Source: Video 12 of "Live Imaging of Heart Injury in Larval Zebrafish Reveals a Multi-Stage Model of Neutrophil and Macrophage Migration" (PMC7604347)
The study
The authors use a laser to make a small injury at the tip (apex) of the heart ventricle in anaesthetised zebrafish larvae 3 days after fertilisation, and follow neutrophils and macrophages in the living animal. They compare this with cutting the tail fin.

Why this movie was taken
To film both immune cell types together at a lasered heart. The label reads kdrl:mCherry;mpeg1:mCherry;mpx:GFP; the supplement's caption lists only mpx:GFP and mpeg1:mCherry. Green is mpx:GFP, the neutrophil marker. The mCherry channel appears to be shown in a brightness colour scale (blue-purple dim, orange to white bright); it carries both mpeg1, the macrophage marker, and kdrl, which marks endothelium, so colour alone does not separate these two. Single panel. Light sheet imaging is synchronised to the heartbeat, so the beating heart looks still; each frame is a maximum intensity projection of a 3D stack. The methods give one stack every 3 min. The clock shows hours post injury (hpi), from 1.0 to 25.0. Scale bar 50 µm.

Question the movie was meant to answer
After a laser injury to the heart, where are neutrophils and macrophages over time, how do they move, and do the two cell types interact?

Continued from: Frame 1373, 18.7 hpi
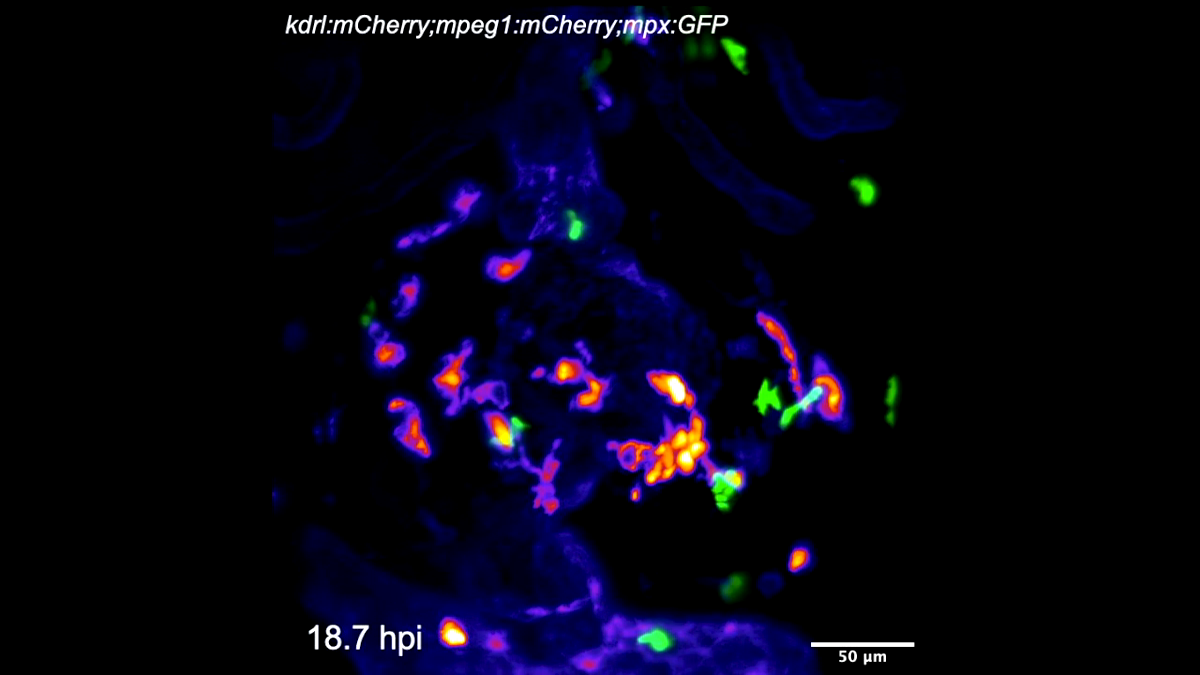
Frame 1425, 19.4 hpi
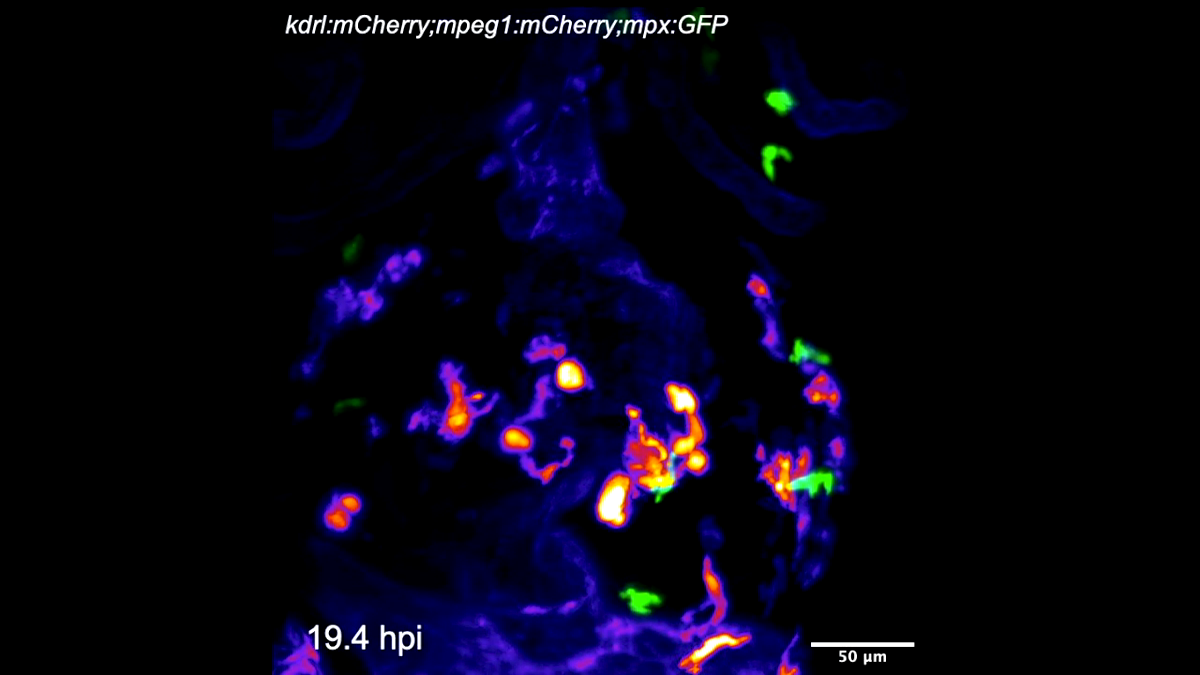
The apical cluster is now shedding a macrophage, the clearest departure so far. From 18.9 hours one cell stretched out of the cluster's tip toward the yolk; by 19.2 it had separated, and by 19.4 an elongated macrophage, probably the same one, reaches the yolk border. It covered roughly 50 µm in half an hour, nearly 2 µm/min, which fits crawling along a surface rather than drifting in fluid. The cluster left behind has opened into branched and rounded cells, and a large, bright round macrophage has appeared beside it at 19.4. A row of equally bright bodies lay along the yolk in one stack at 19.1, so it may be a loose cell carried there by pericardial fluid. What triggers release from the cluster is not visible.

Neutrophils made two visits. Those overlapping the cluster at 18.8 were gone by 18.9, so any tethering was brief. From 19.2 one neutrophil slid through the cluster from its outer-wall side, left near the tip by 19.3, stretched across the gap and by 19.4 overlaps a branched macrophage outside the ventricle: two macrophage meetings in series by probably one cell. A fainter neutrophil still overlaps the cluster. The macrophage began to leave before this second visit, so that visit did not start its departure.

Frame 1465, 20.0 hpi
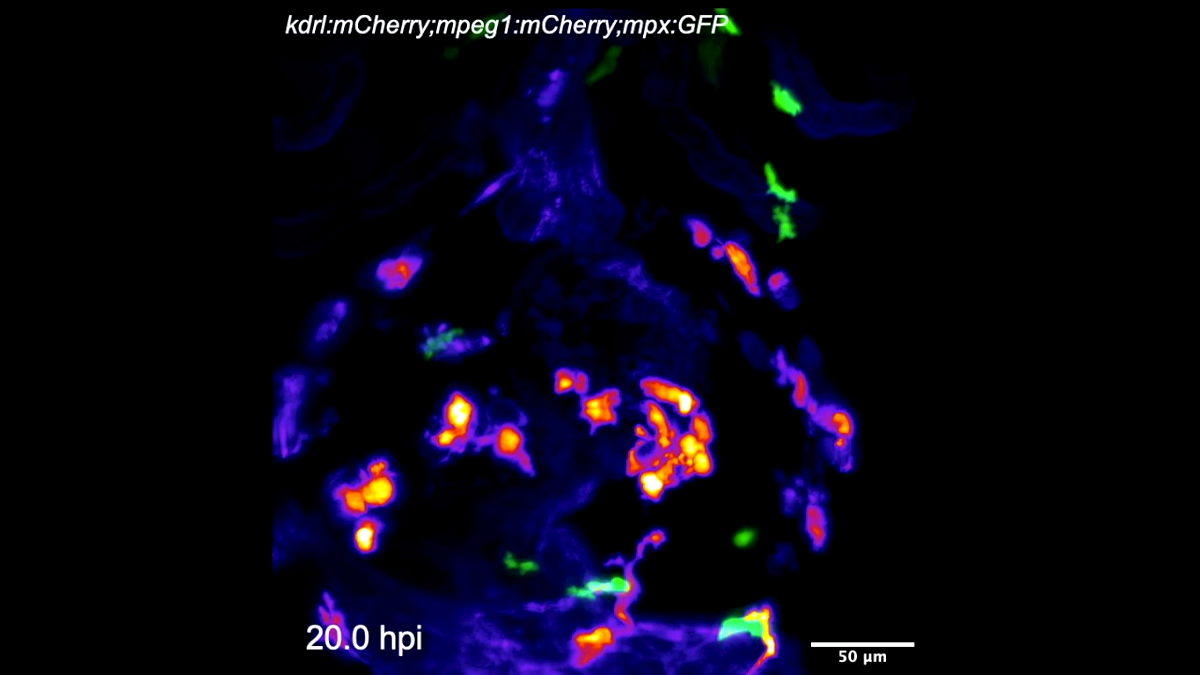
The apical cluster is taking macrophages back as well as releasing them. The large round macrophage beside it was drawn in by 19.7 hours and the group packed more tightly. At 19.9 a row of bright bodies lay between cluster and yolk, gone by 20.0; this was probably one or two loose macrophages swaying in pericardial fluid. The cell that left earlier stayed at the yolk border until at least 19.7. Over mid-ventricle, one round macrophage became two-lobed at 19.6 and two separate bodies by 19.8, either a division or two overlapping cells parting.

Neutrophils met macrophages in series. The one at the cluster reached past its tip at 19.5 and was gone by 19.6, which fits crawling through. Another let go of the macrophage outside the ventricle after 19.5, crossed toward the yolk at about 4 µm/min, a crawling pace, and overlapped a macrophage there by 19.8. Neutrophils still overlap yolk-border macrophages at 20.0, so macrophage encounters neither stop a neutrophil nor send it clear of others.

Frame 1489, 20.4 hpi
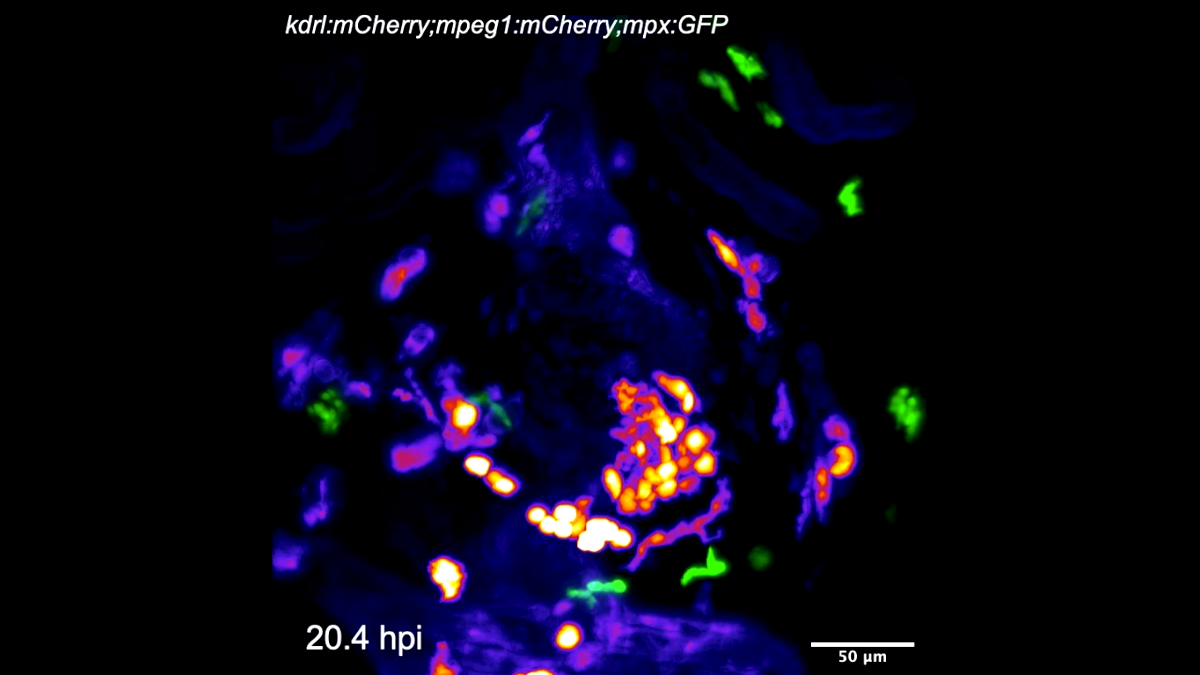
The apical macrophage cluster is taking in neighbours while free cells sweep past it. Two neighbours over the ventricle reached its edge by 20.2 hours, and the elongated macrophage anchored at the yolk border let go and crawled about 35 µm toward the apex, roughly 1.5 µm/min, now lying just below the group. Exchange with the yolk surface therefore probably runs both ways. The extremely bright beaded row between cluster and atrial side appeared only at 20.4, so it is probably one or two loose macrophages swaying during a stack. The cluster's own area looks about a third larger than minutes ago and beaded in the same way, so swaying may account for that and it does not prove many more cells.

One neutrophil crawled along the yolk side and up to the apex at about 5 µm/min, touched or overlapped a macrophage at the cluster's edge at 20.2, and was gone from there by 20.4. Another parted from its yolk-border macrophage by 20.1 and moved toward the heart, while a third held its place after its macrophage partner crawled off. Partings thus start from either cell, giving no consistent sign of macrophages driving neutrophils away.

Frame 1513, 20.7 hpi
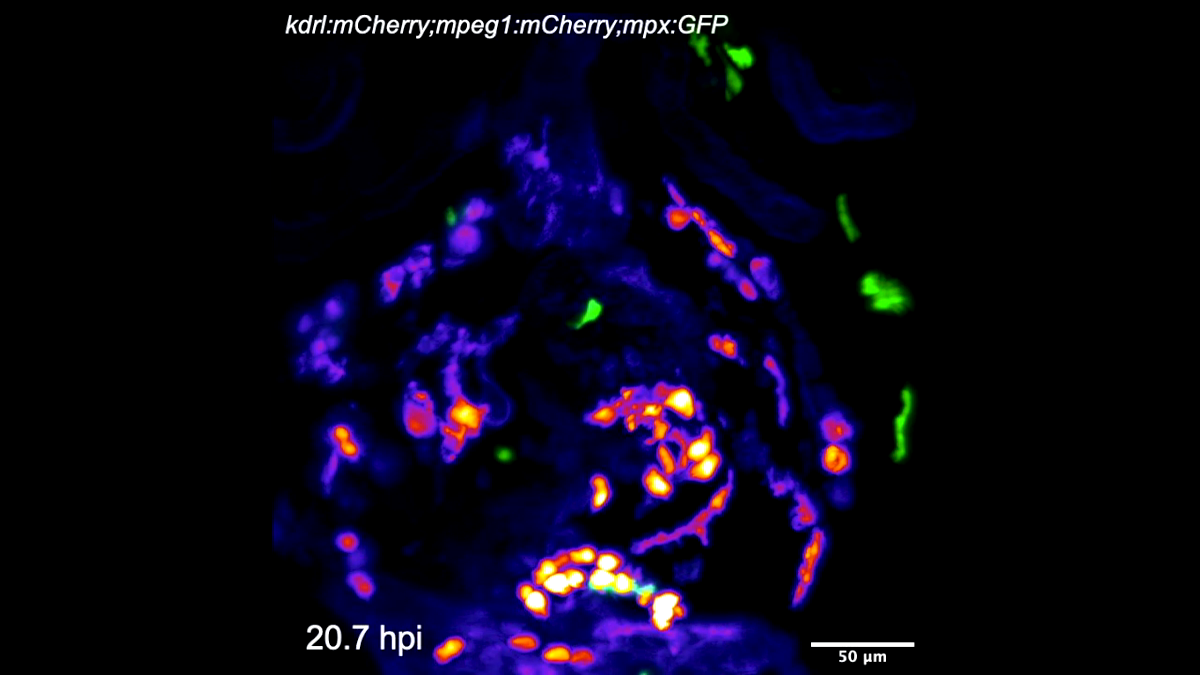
The apical macrophages are held only loosely, and many around them seem to be afloat. The beaded row of 20.4 hours vanished within minutes and the cluster's packed look shrank to an open arc, so swaying during the stack probably inflated both. One macrophage came free on the cluster's yolk side by 20.5 but hovered within about 15 µm, and the elongated one lies along the edge without merging. Rounded macrophages appeared abruptly between atrium and yolk at 20.6, then changed places, as free cells in pericardial fluid would. The new bright arc at the yolk border is probably the same effect.

Neutrophils instead crawl steadily. One moved from the outflow tract onto the ventricle at about 3 µm/min, while another left the apex's vicinity for the yolk at a similar pace. Another probably slid past the branched atrial macrophage. A fourth held still as macrophages repeatedly overlapped it from 20.5, so contact did not dislodge it. A faint neutrophil overlap with the cluster at 20.6 was already gone by 20.7.

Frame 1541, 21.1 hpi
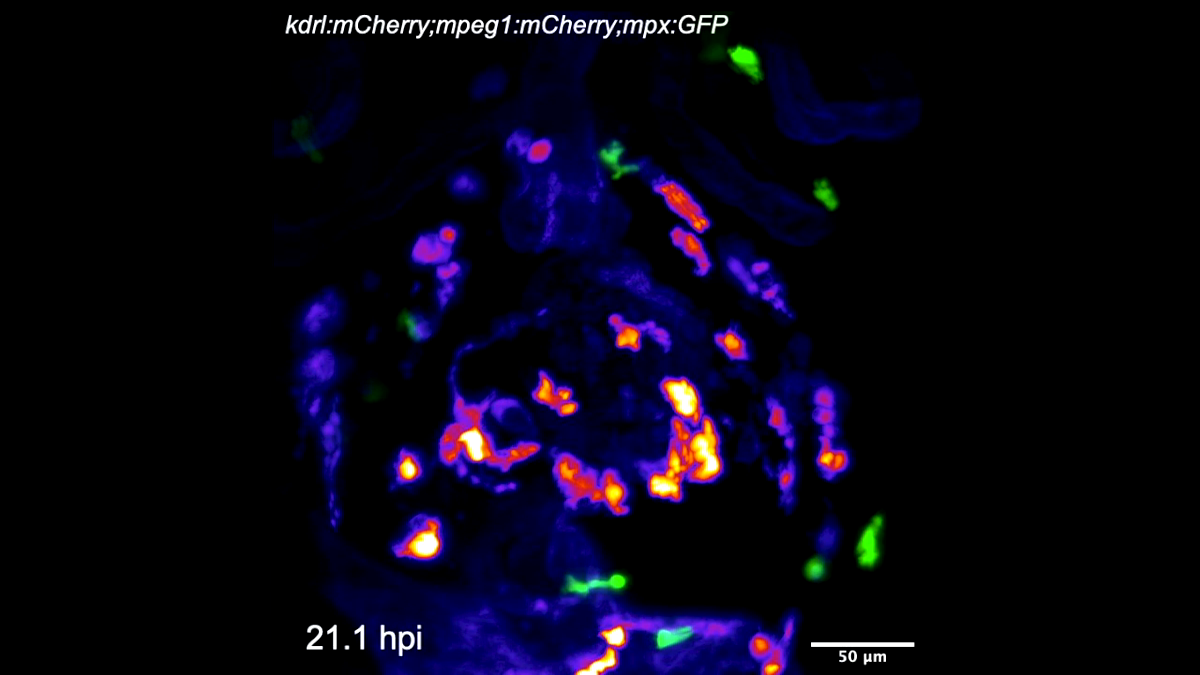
The apical macrophage group is reshuffling, taking in one cell while losing others. The elongated macrophage beside it crawled up and overlapped its yolk-side edge by 20.9 hours. Branched macrophages at the ventricular end separated from it by 21.0, and one probably crawled toward the outflow tract. By 21.1 another piece, possibly the newcomer, lies apart on the atrial side. A long process on the atrial macrophage also became a separate cell by 21.0, so it was probably two overlapping cells that parted. Bright macrophages between atrium and yolk kept changing number and place, finally leaving two compact bodies, which supports swaying in pericardial fluid rather than mass arrival.

No neutrophil overlaps the apical group. The one on the ventricle turned back without reaching the wound, crawled to the outflow tract at about 3 µm/min, came beside a pericardial macrophage at 21.0, then moved off. The yolk-border neutrophil stayed after its overlapping macrophages vanished, so they were not holding it there.

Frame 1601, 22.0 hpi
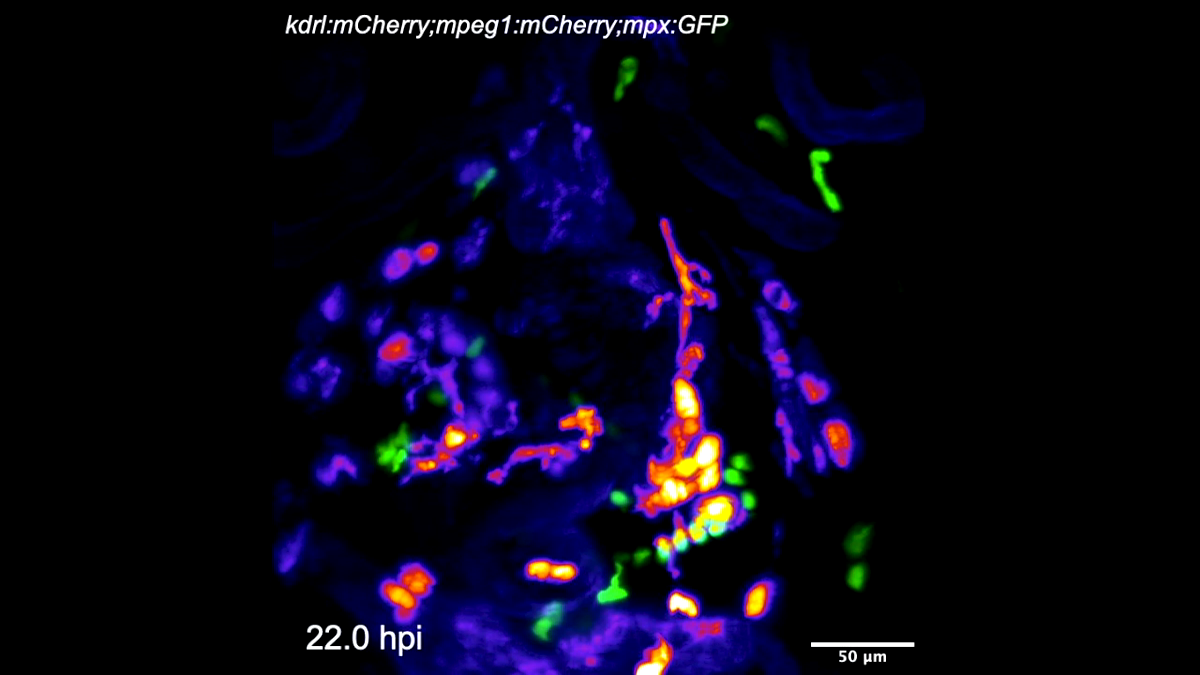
The apical macrophages are reassembling along the outer ventricular wall. By 21.9 hours, cells between outflow tract and apex had lined up above the group, and by 22.0 they form an almost continuous, branched chain reaching it; one probably crawled across from mid-ventricle. The macrophage apart on the atrial side also moved back, probably about 60 µm along the yolk side at roughly 1.2 µm/min, to lie just beneath the group, so it was still held near the wound. Shared adhesion to the wall is likely. The large, curved beaded mass near the atrium at 21.6 and the evenly spaced bright bodies near the yolk at 21.9, both gone by the next stack, are probably swaying macrophages sampled repeatedly, not dividing cells.

Neutrophil spots swept across the ventricle and apex at 21.4, then vanished, again fitting fluid motion. At 22.0 spots flank and overlap a macrophage beneath the cluster; their matching beading suggests the pair sways together, perhaps attached. Beside the atrium, neutrophils repeatedly overlapped or bordered a rounded macrophage between 21.4 and 21.9, without consistent displacement.

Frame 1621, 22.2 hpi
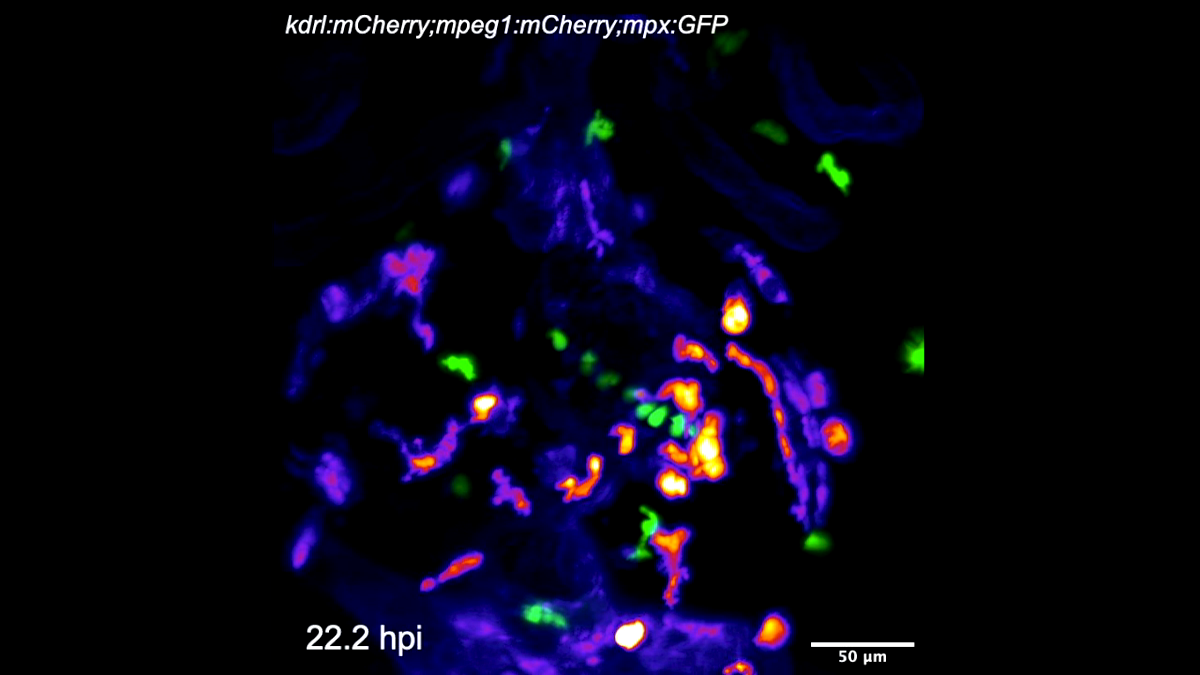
The chain of macrophages along the outer ventricular wall came apart within minutes, so the wall adhesion I suggested at 22.0 hours is weak or short-lived. Its outflow-side end separated first and bridged toward the pericardial lining by 22.1. By 22.2 an elongated macrophage lies along that lining, with a rounded one at its upper end, so the bridging cell probably crawled across. The apical macrophages remain as an open group, held more firmly than the wall cells. A curved row of bright bodies near the yolk, gone by 22.2, again fits a swaying macrophage.

The beaded neutrophil-macrophage pairing beneath the cluster also ended quickly, arguing against firm attachment. A branched macrophage has since held there, and one neutrophil moved about 20 µm toward it at roughly 3 µm/min, probably crawling, and now borders it. Another lay along a macrophage process near the atrium until the two parted. Neutrophil spots now trail across the ventricle into the apical group, probably spread by fluid motion; whether they stay is unknown.

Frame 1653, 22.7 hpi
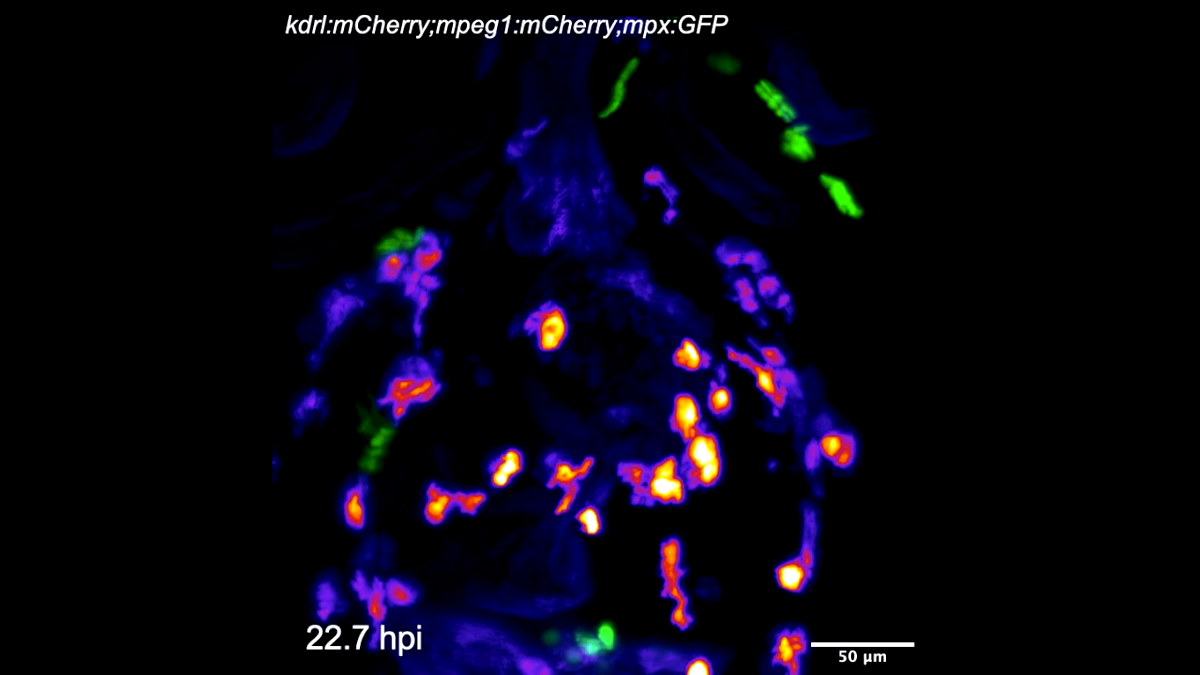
The apical macrophages hold the ventricular wall while neutrophils crawl between macrophages elsewhere. The apical group drew into an arc by 22.3 hours and is now a loose chain of mostly rounded cells along the outer wall, so it regroups repeatedly even though wall attachment is weak. The branched macrophage beneath it kept its place until 22.5, then narrowed. The elongated one along the pericardial lining shortened, probably withdrawing its long end. A round macrophage that suddenly lay over the ventricle by 22.7 was probably carried by fluid.

The neutrophil trail over the apex was gone by 22.3, so it was no recruitment. The neutrophil beneath the cluster also left its macrophage, overlapped another at the ventricle's base by 22.4, bridged toward the atrial macrophage at 22.5 and probably is the one bordering that cell now. That route, about 5 µm/min, fits crawling. A second crossed the atrial side to overlap pericardial macrophages. Serial visits again show no consistent repulsion; attraction is unproven.

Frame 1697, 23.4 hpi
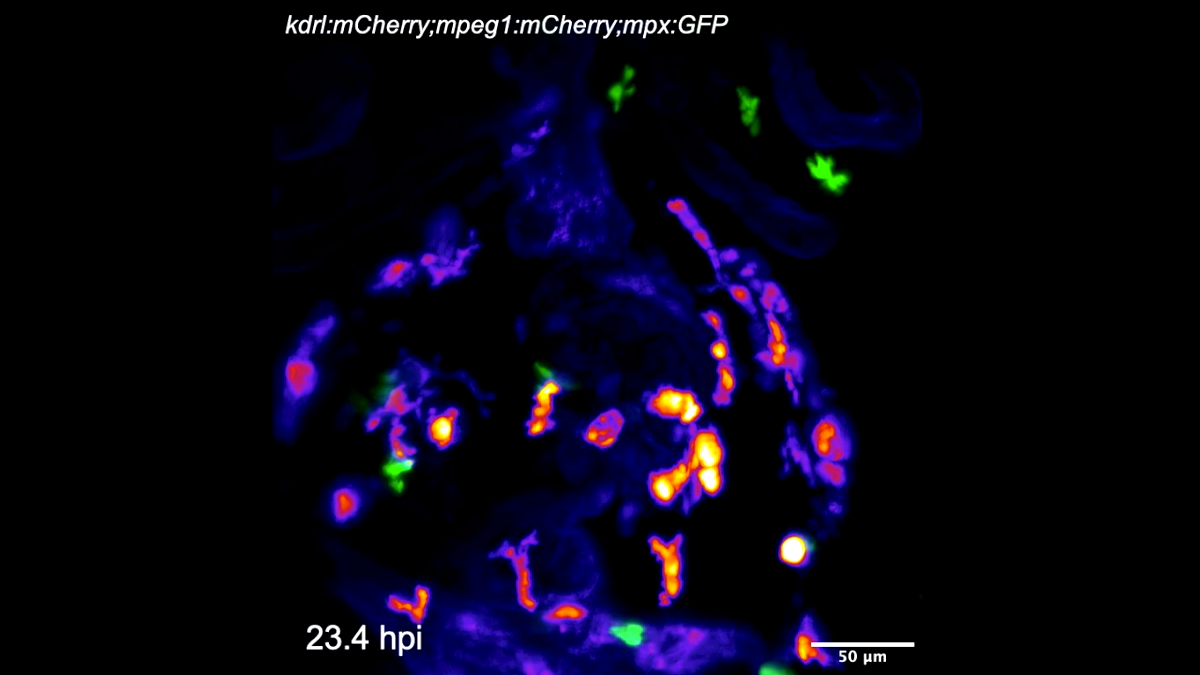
The apical macrophages are condensing again: loose neighbours rejoined the group by 23.0 hours, and by 23.4 a compact, lobed core remains while an elongated chain separates along the outer wall. The macrophage beneath them rounded up and re-stretched in place. Near the outflow tract, another lengthened into a thin process reaching the pericardial lining cells, fitting crawling along that surface. The round macrophage over the ventricle held until 23.2, was missing from one stack, and is probably the round cell now about 40 µm nearer the atrial macrophage, so its hold was temporary.

Neutrophils still bypass the wound. One left the atrial macrophage, crossed the ventricle's base at roughly 3 to 7 µm/min and now borders a mid-ventricle macrophage; others kept bordering or overlapping the atrial cell. On the pericardial lining a neutrophil had hardly moved since 22.2, shifting only a few micrometres, and from 22.8 a bright macrophage came up against it, lost its tail and rounded while the neutrophil stayed for about 25 minutes. The neutrophil signal then drew onto the macrophage's edge and only a faint rim remains. Here the macrophage came to a stationary neutrophil, but whether it slipped behind, left or was partly engulfed the projection cannot decide.

